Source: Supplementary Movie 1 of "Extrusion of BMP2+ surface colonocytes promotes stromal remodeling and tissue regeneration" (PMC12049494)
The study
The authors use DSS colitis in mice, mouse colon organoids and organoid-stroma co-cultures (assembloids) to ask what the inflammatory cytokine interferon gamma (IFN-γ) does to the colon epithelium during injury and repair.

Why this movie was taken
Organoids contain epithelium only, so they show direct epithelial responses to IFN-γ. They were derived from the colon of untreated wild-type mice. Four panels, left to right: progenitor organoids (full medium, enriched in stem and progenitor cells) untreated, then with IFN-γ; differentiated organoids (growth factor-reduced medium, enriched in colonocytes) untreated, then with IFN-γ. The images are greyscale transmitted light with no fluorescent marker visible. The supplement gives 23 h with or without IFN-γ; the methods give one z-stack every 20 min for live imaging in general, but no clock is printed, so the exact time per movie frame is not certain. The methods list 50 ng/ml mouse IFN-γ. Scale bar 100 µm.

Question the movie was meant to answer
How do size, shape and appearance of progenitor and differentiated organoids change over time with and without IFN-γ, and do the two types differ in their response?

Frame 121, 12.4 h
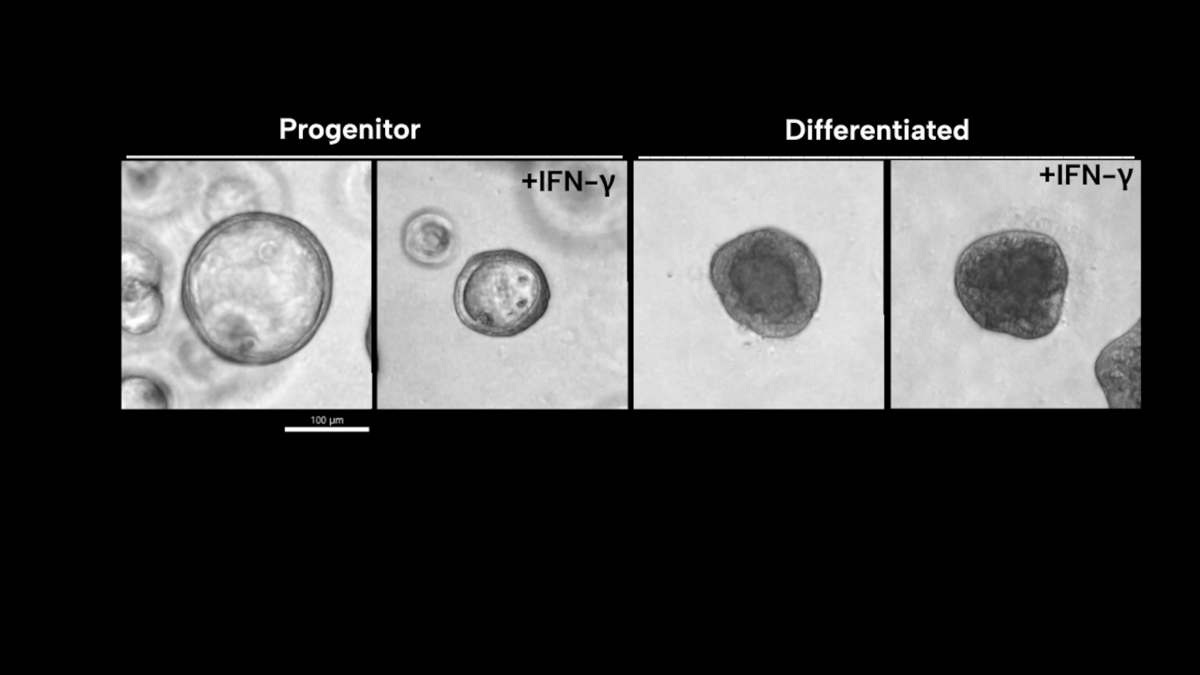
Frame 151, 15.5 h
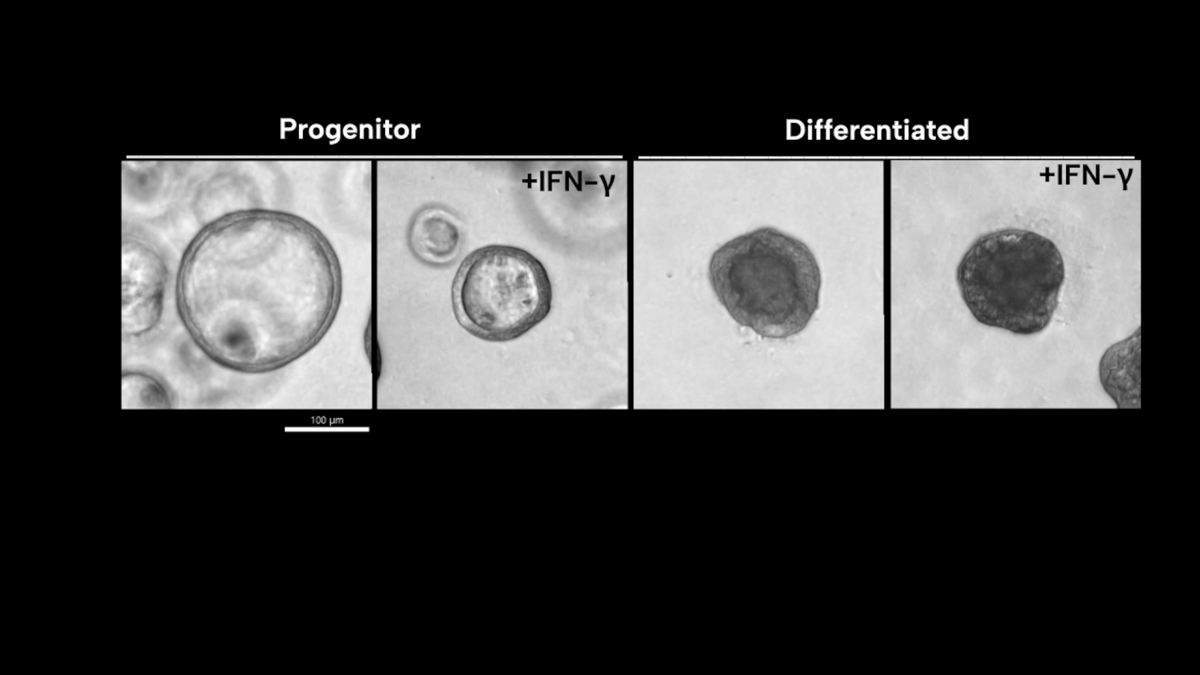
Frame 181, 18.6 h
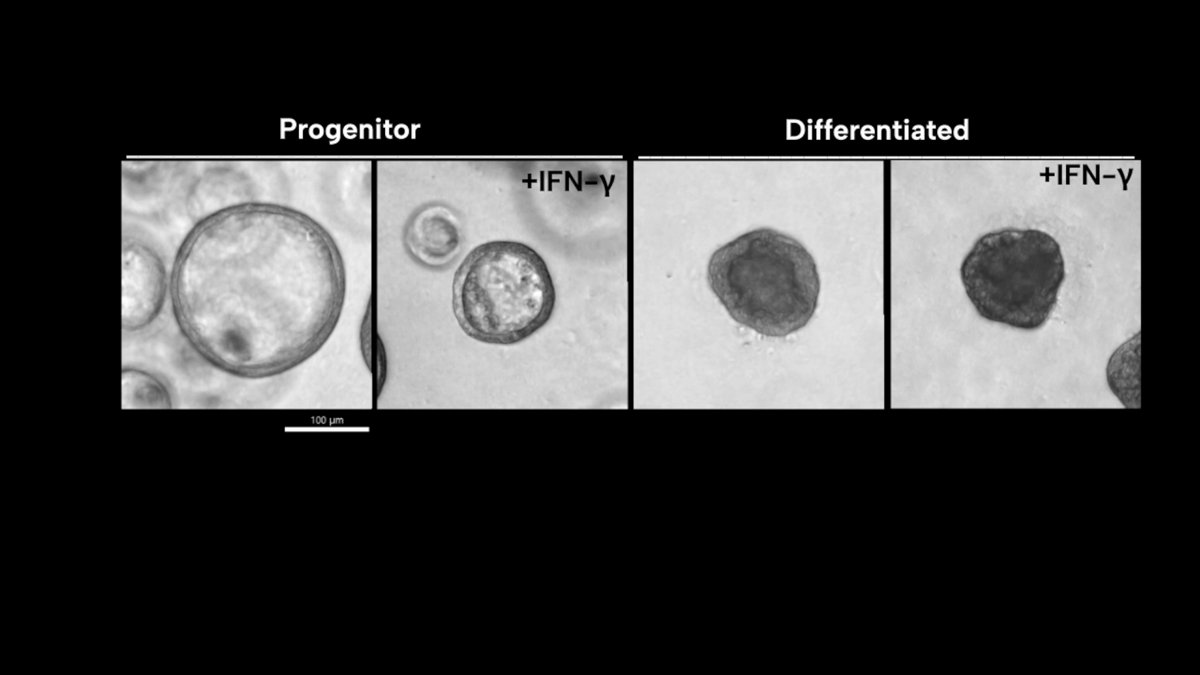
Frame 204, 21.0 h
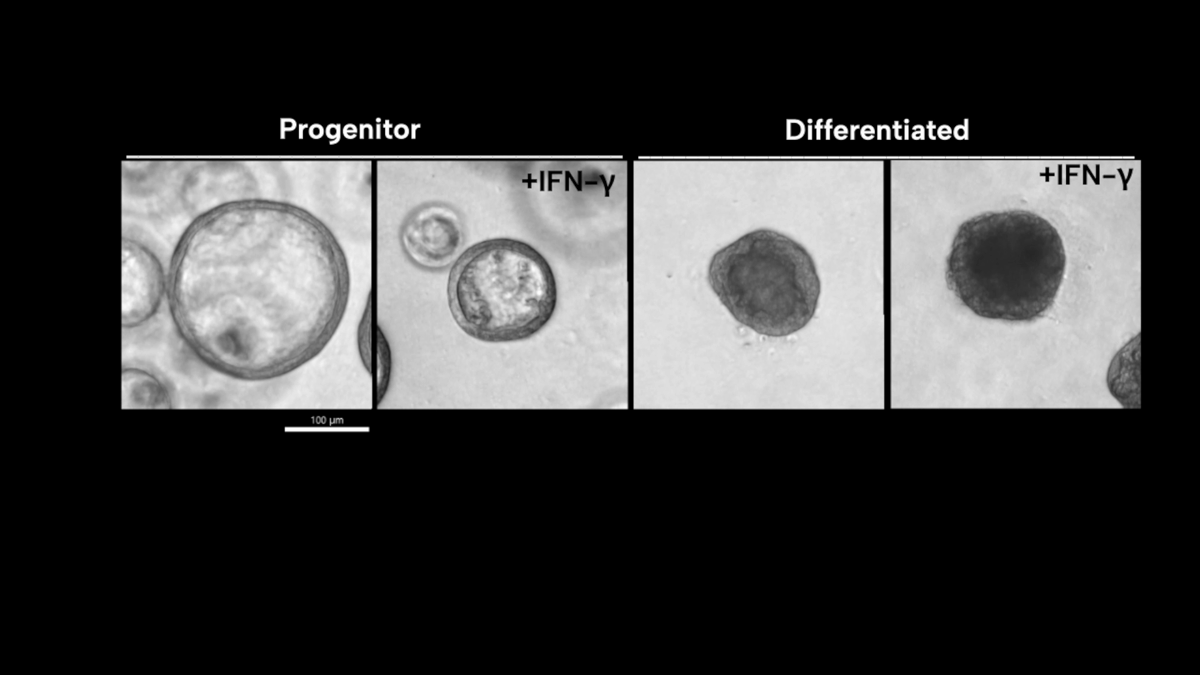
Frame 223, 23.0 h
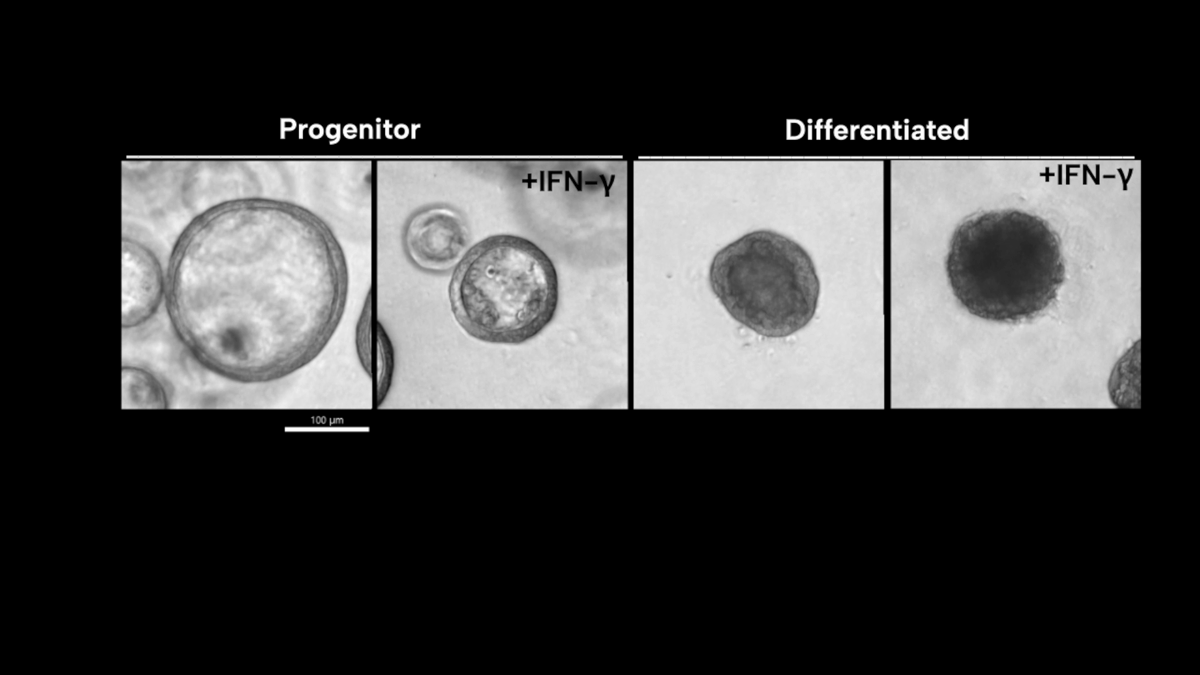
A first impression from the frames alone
Compacted colonocyte organoid re-expands abruptly and becomes more opaque, not clearer. The treated colonocytes narrow and darken for hours, then between about 20.3 and 20.9 h the organoid becomes round, regains about its starting width and darkens further in the centre. Simple lumen refilling should make it paler, and continued contraction should keep it small. Possible explanations are near-synchronous swelling of dying cells (lytic death), sudden loss of contractile tension that lets a packed mass become spherical and thicker along the light path, or wall rupture with rearrangement. A slow phase followed by a switch suggests a threshold in the tissue rather than independent cell loss.

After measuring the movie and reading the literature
Shrunken dying gut organoid suddenly swells and darkens
One mouse colon organoid exposed to interferon gamma shrank slowly by about a quarter, then over two images widened back to its starting size, pushed out a short-lived clear bulge, lost its sharp outline and became darker; wall failure during cell death is the likeliest cause but was not tested.

This is one event in one organoid, and its cause could not be tested: the movie has no death, membrane or actin reporter and the z-stacks are not available. The second treated differentiated organoid in view, cut off by the panel edge, compacts and darkens but has not re-expanded by the end.

The event itself is real. The treated differentiated organoid loses 23% of its projected area over most of the recording, then regains all of it in two consecutive images: +12.0% at frame 196 and +19.7% at frame 200, against a usual step variation of 0.7%. The first step brings slight paling of the core; the second darkens it from grey level 65 to 49 and raises summed optical density by a third. The file holds 60 distinct images, so 'abrupt' means within about 40-47 minutes. The other panels, fixed background and the neighbour show no jump, and the untreated differentiated organoid only shrinks slightly and smoothly.

The first reader missed a clear granular bulge at frame 200, almost gone one image later, and loss of the dark outer contour, after which the edge frays. 'Rounding' is only smoothing of scallops; circularity does not rise.

The likeliest reading, about even odds, is terminal wall failure in a dying organoid: cells loosen, round up or swell and some content protrudes. Area and summed optical density rising together disfavours simple rolling or rounding. But the organoid also moved, its edge softened and its inner texture weakened, which fits partial loss of focus, so that rival keeps about 20%. Recoil alone should have restored the starting transparency. Lytic death is plausible, since IFN-γ activates MLKL and gasdermin D in human enteroids, but was not tested. A tissue threshold cannot be judged from one organoid.

The other two movies show progenitors only and no re-expansion of this kind; a treated progenitor in Movie 3 collapses and darkens as dye-positive cells fill its lumen.

The source paper calls the process disintegration, prints the final dark state in Fig. 1h and shows clumps at 48 h with a few percent viability. Its stills skip the shrunken minimum and the switch. Related papers opened report IFN-γ-induced death by endpoint assays; in the passages read I found no shrink-then-swell sequence. The outcome is known; the two-phase route is an undescribed detail from a single organoid.

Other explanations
1. The organoid rolled, floated or left the focal plane: about 20%. For: displacement, softer edge, weaker texture. Against: fixed neighbour and background do not shift; summed OD rose 43%; the bulge is new. Test needed: the original z-stack, not available.

2. Near-synchronous lytic death (pyroptosis or necroptosis) as the specific driver: about 15%. For: fast swelling, clear bleb-like bulge, slightly paler first step, IFN-γ activates MLKL and gasdermin D in human enteroids. Against: the second step darkens strongly; no dye here; Movie 3 shows apoptosis-dye-positive shedding, though in a progenitor. Test needed: membrane dye and inhibitors, not available.

3. Loss of contractile tension with recoil, no lysis: about 9%. For: returns almost exactly to starting area; first step is slightly paler. Against: core ends far darker than at the start (88 vs 45-49).

4. Eversion through a breach: about 4%. For: basal outline lost. Against: no opening or folding sequence, no polarity marker.

5. Lumen refilling: about 1%; the second step darkens instead of clearing.

6. Splice, dropped time or exposure change: below 1%.

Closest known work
Nearest: PMC12049494 (source; opened, passages and figures): same organoid, reports disintegration and viability loss. What is left as new is only the shrink-then-swell sequence and the transient bulge, in one organoid.
PMC11994596 (opened, part read): IFN-γ alone disrupts human small-intestinal enteroids and raises cleaved caspase-3, phospho-MLKL and cleaved GSDMD. Same: IFN-γ-induced organoid death with lytic markers. Differs: human small intestine; no time-lapse shape sequence in the part read.
PMC8459343 (opened, passages read): IFN-γ plus TNF-α kills human colonic cells and organoids through JAK1/2-STAT1-caspase-8, independent of MLKL and caspase activity. Differs: two cytokines, endpoint viability and images.
PMC8570691 (opened, passages read): IFN-γ acts on mouse Paneth cells, with death distinct from canonical routes per the abstract. Differs: small intestine, no such dynamics in passages read.
PMC13187038 (not opened, search abstract only): IFN-γ toxic to mature lung AT1-like cells in organoids.

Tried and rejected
Splice or time gap: no simultaneous jump elsewhere. Stage drift, whole-field refocus or exposure change: fixed regions and neighbour stable. Threshold dependence: same result at two thresholds. Constant-volume rounding or rotation at fixed attenuation: disfavoured by summed OD +43%, not excluded because OD is not strictly conserved under defocus or scattering. Volume: not claimed, as z-extent is unknown. Replication: not seen in Movies 2 and 3 (wrong cell type) or in the cropped neighbour. Not possible here: z-stack volume, membrane or caspase dye, inhibitors, more organoids. Checks stopped with script errors; the analysis was repeated in a check.

